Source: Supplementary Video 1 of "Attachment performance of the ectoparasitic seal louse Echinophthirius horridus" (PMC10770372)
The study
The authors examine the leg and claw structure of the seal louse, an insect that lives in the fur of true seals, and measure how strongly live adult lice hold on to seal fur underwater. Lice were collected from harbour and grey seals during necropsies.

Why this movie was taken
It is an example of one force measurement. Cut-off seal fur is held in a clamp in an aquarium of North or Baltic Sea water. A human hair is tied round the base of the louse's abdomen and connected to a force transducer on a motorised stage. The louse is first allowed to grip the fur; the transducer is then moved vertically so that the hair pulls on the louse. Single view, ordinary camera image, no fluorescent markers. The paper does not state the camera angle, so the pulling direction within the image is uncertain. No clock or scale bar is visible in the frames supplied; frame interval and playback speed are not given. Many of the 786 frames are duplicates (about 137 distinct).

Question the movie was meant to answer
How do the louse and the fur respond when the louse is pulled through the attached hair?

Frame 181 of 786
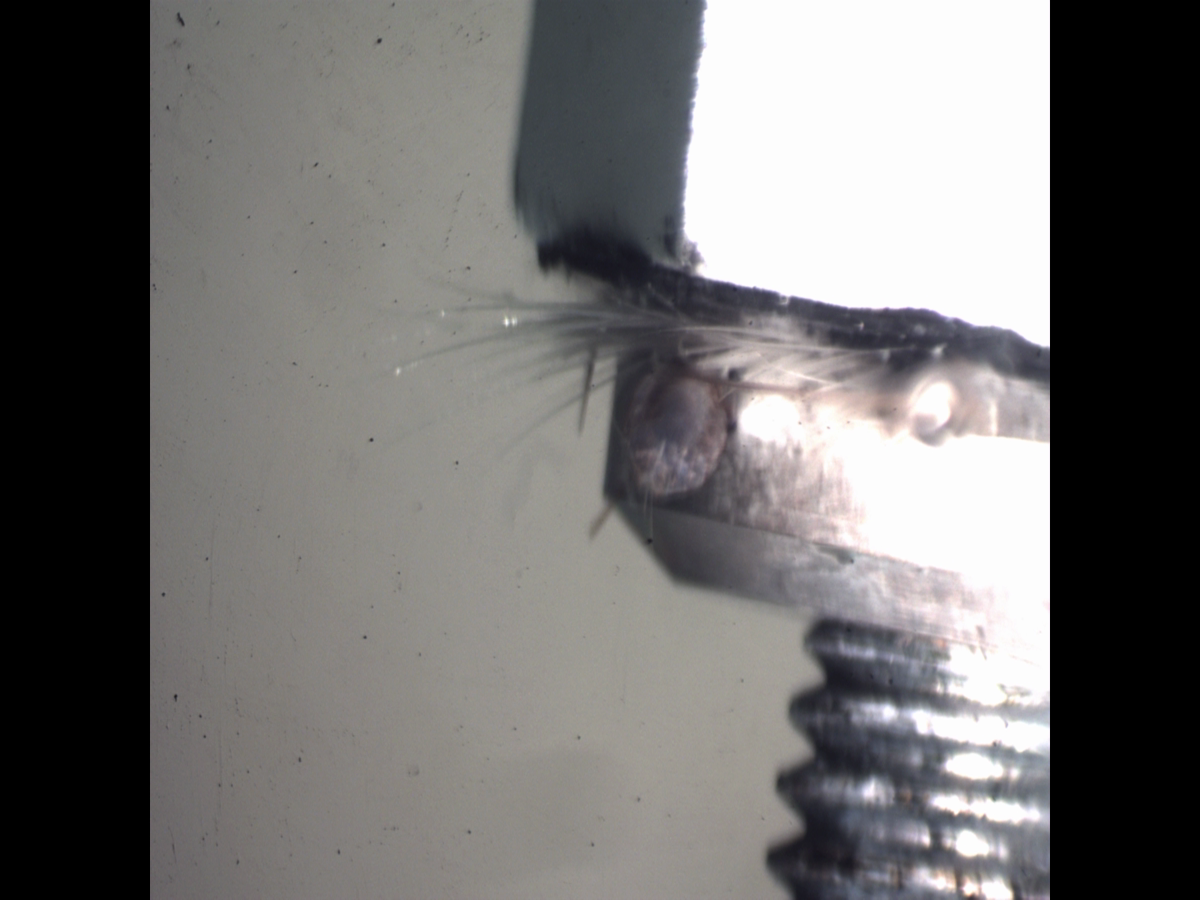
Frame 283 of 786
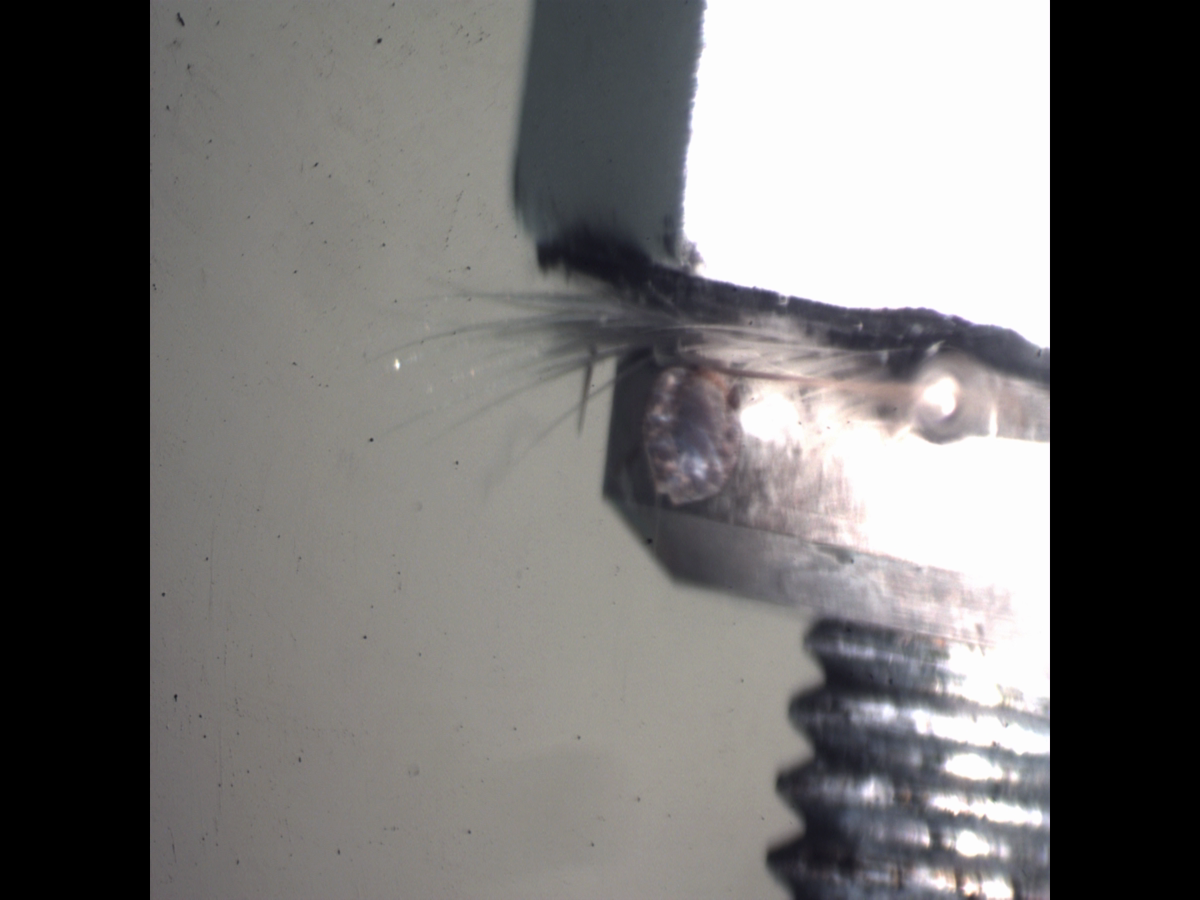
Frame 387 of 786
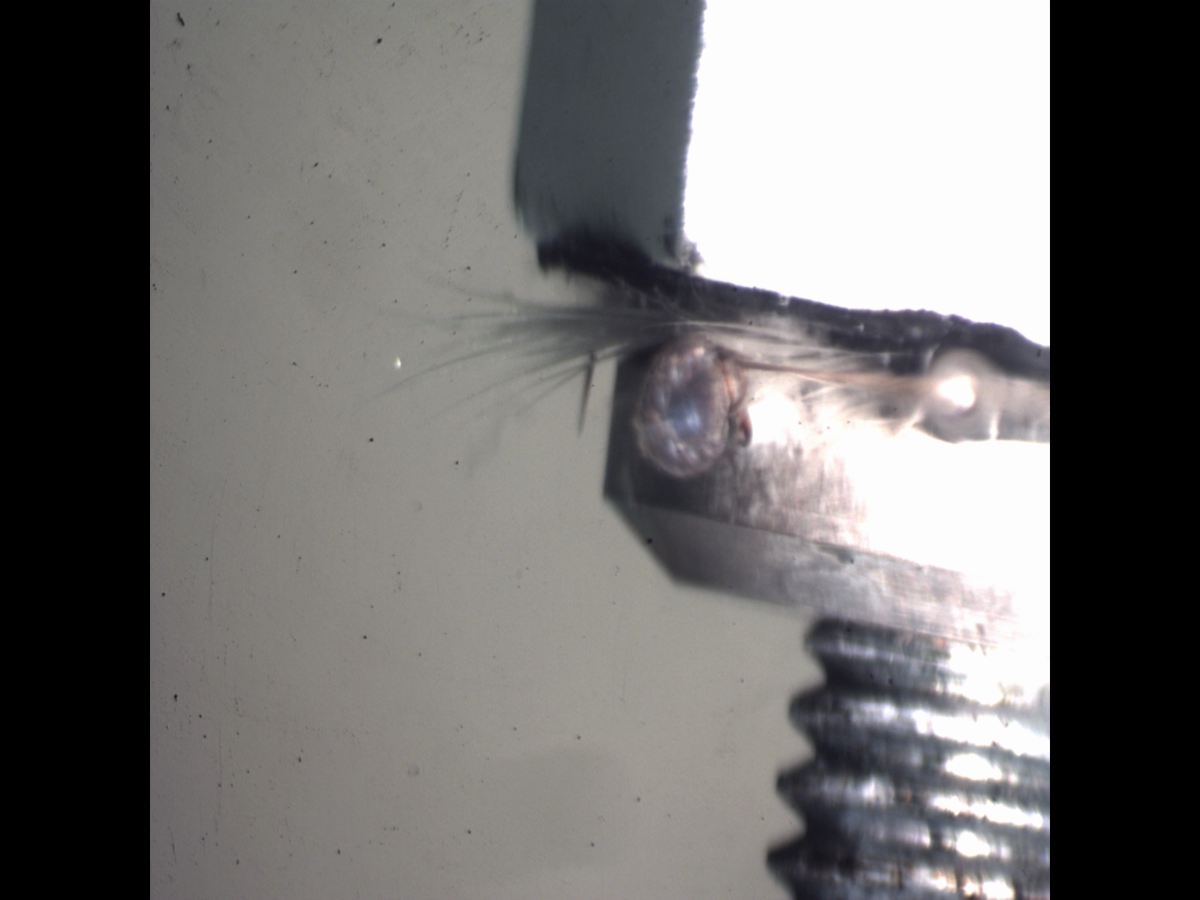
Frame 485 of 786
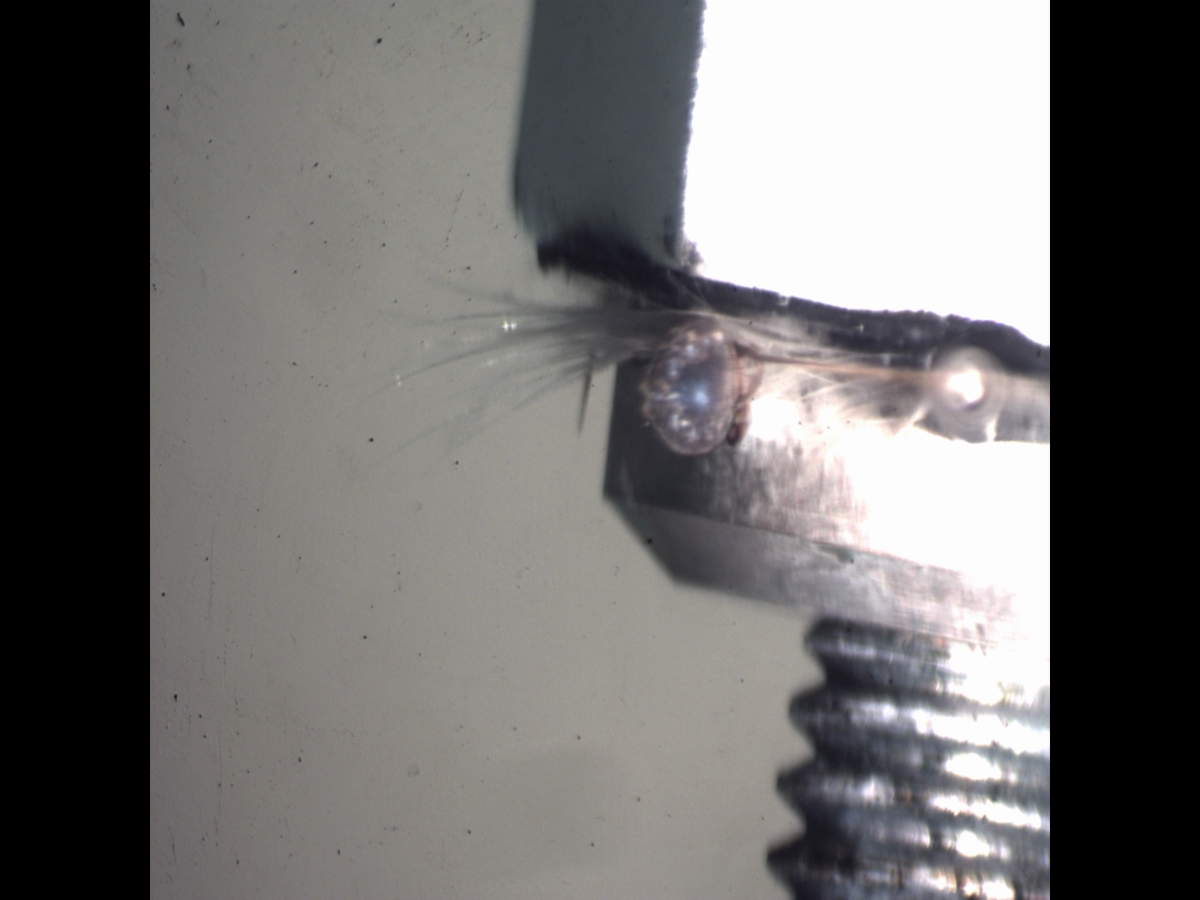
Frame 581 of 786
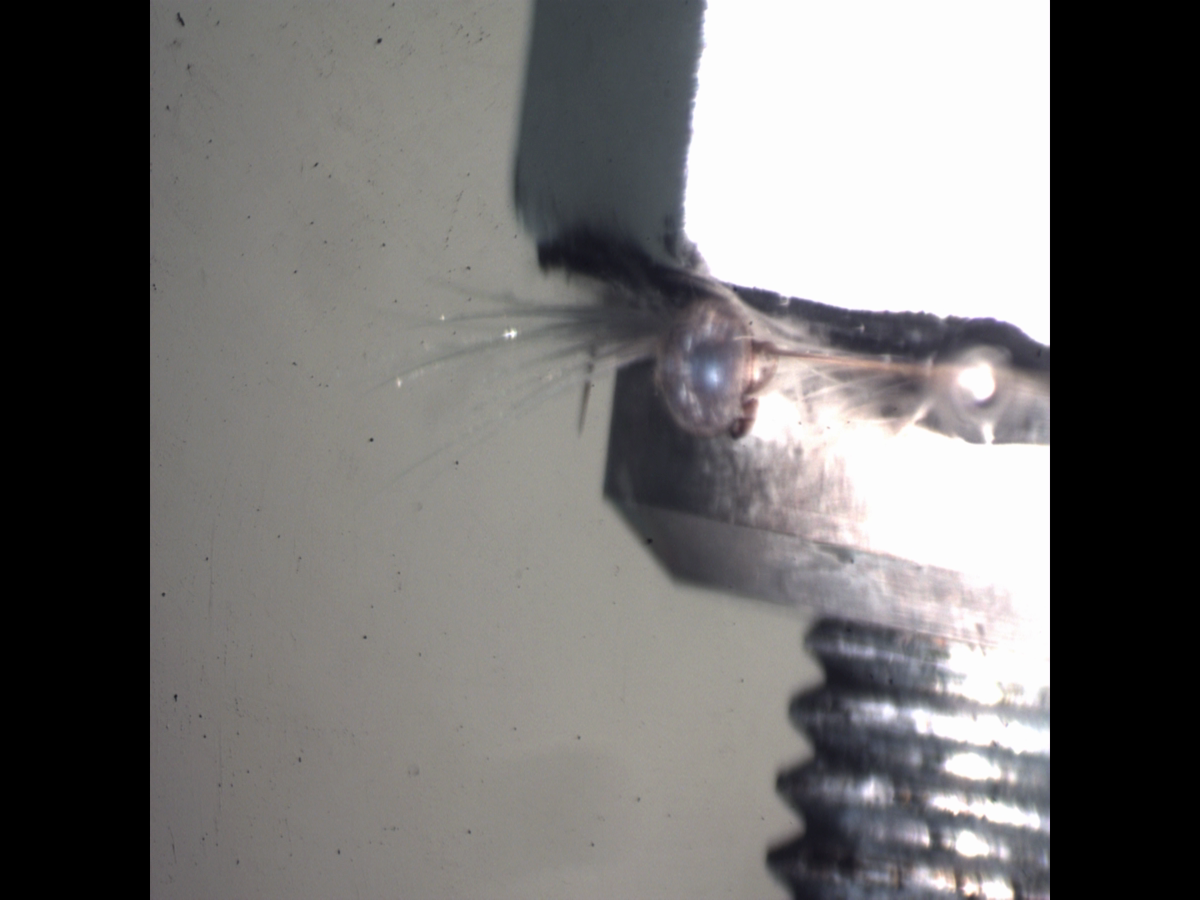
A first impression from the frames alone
One abrupt turn during the hold, opposite to the tether bead's drift. Seen: the abdomen creeps with its long axis visible up to frame 381, then at 387 it is rounder, closer to the fur and shifted away from the bead, and a dark reddish projection is exposed. It then stays held for more than 200 frames. Inference: this looks like a partial failure, in which one claw or hair gives way, the body re-pivots on the remaining contacts and the hold survives. It would mean that attachment is redundant and fails in steps. An active push by the louse, or alignment with a pull directed in depth, could look similar.

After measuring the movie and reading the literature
Pulled seal louse lurches before losing its grip
In one filmed pull, a seal louse lurched to a new position and some of the lifted seal hairs sprang back before it finally came off, which may mean its grip loosened in stages, although no claw could be seen letting go.

A seal louse with a human hair tied round its waist is pulled from clamped seal fur until it comes off. The first reader saw one abrupt turn at frame 387 and proposed that a claw or hair gave way without loss of the hold. That cause cannot be tested here: claw contacts are not resolved, no force trace is tied to the movie, and there is one trial.

The turn is real. A new image appears only about every 15 file frames; across one such gap the tail tip moves about 16 px, against 1-2 px vertically per scene before. Clamp and background stay still. The posture lasts until release at 625.

Three parts need correction. The step is the largest of four marked transitions in the taut phase. The dark projection is a leg, partly visible before 387, and legs on that flank hang clear of visible fur before pulling. The bead's jump is within tracking scatter.

The fur jumps at 387 too, but not as a simple release would predict: of 40 displaced fur patches, 21 became less like the released fur and 9 more like it. The larger fur change came earlier, between 309 and 353, for 21 of 40 patches. So release of a claw or hair at 387 in particular is not shown.

Across the whole hold there is better evidence for loosening. Three lifted hairs could be followed and all three fell back before release, one fully to its final position; another fell 27 px but still jumped 14 px at release, so it still carried load. Of the 40 patches, 13 recovered before release, 15 only at release, and 12 lay between. Patches overlap and are not independent.

My reading is staged rearrangement of the grip, about 45%. Passive alignment with a pull partly in depth, freeing a snag on the way, is close behind (about 30%) and could also free hairs. Active movement is possible: an unloaded louse in Supplementary Video 2 re-grips and swings its body quickly.

The paper, as far as read, reports only maximum force, and its one plotted curve has small inflections and a single terminal drop. The nearest known result is a later study of the same species, in which three legs suffice for walking and rotating on a hair. What is left is a record of fur recoil and a body step under load in one louse, an ordinary expectation for a grip with six claws. Force traces synchronised with claw close-ups would settle it.

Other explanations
1) Passive turning into line with a pull that has a depth component, with abdomen or setae catching on fur and freeing, no claw lost (about 30%). For: the outline rounds over the whole pull, the loop turns upright, the freed louse goes out of focus; Fig. 1d pulls across the hairs; fur at 387 moved mostly away from its released state. Against: smooth alignment alone does not give a 16 px one-scene step, so a snag is needed. It can also explain the hair recoil, so it is not separated from the best explanation.
2) Active movement by the live louse (about 20%). For: in Supplementary Video 2 an unloaded louse re-grips and swings its body between frames 211 and 230 (1 louse). Against: the posture lasts 16 scenes without visible leg cycling; the bead does not move towards the louse, though bead tracking is too noisy to be strong evidence.
3) Tether loop slipping on the waist (about 4%). For: loop angle changes at 387. Against: it stays at the waist.
4) Splice, dropped frame or shake (about 1%). Scene spacing is normal, references still, change persists. A dropped frame in the original camera cannot be excluded, but the new posture is real.

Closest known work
Nearest: PMC12749021 (opened in passages), same species, 2025: lice walk securely with only three legs in contact and can rotate about their own axis on a human hair with three legs. Same: spare holding capacity, rotation on a subset of contacts. Differs: free, unloaded lice. What is left as new: fur recoil and a body step during a pull, before release, in one trial.
PMC10770372 (source, opened): same trial type; maximum force only.
PMC10006029 (opened in passages): simple beetle claws slip over flexible plant trichomes, which bend when pulled. Same: slipping along bendable fibres. Differs: no stepwise record in the passages read.
PMC10006028 (opened in passages): stick insects hold less with claws removed; a single claw is prone to rotate and slip. Differs: amputation, flat substrates.
PMC4275900 (opened in passages): review; sharing load among engaged claws. General principle only.
Seven searches located no paper on staged release of a louse from hair. The bee-louse and louse-fly force papers did not appear in search and were not read.

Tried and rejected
Optical flow of the abdomen: glare moves with the light; not used for step size. Outlines: side edges incomplete, so no aspect ratio; tip values after 577 contaminated by the leg. Whole-region phase correlation of the bead returned zero because fixed edges dominate; replaced by centroid and template, which disagree (5.3 against 2.1 px). Whole-region fur correlation: similarity of the left fur to its pre-pull image fell from 0.98 to 0.13 and recovered to 0.69, but regions average different hairs and the middle region was irregular; replaced by single hairs and patches. Body angle in Video 2 is disturbed by crossing hairs. Matching the movie to the Fig. 1e time axis: frame rate and trial identity unknown.

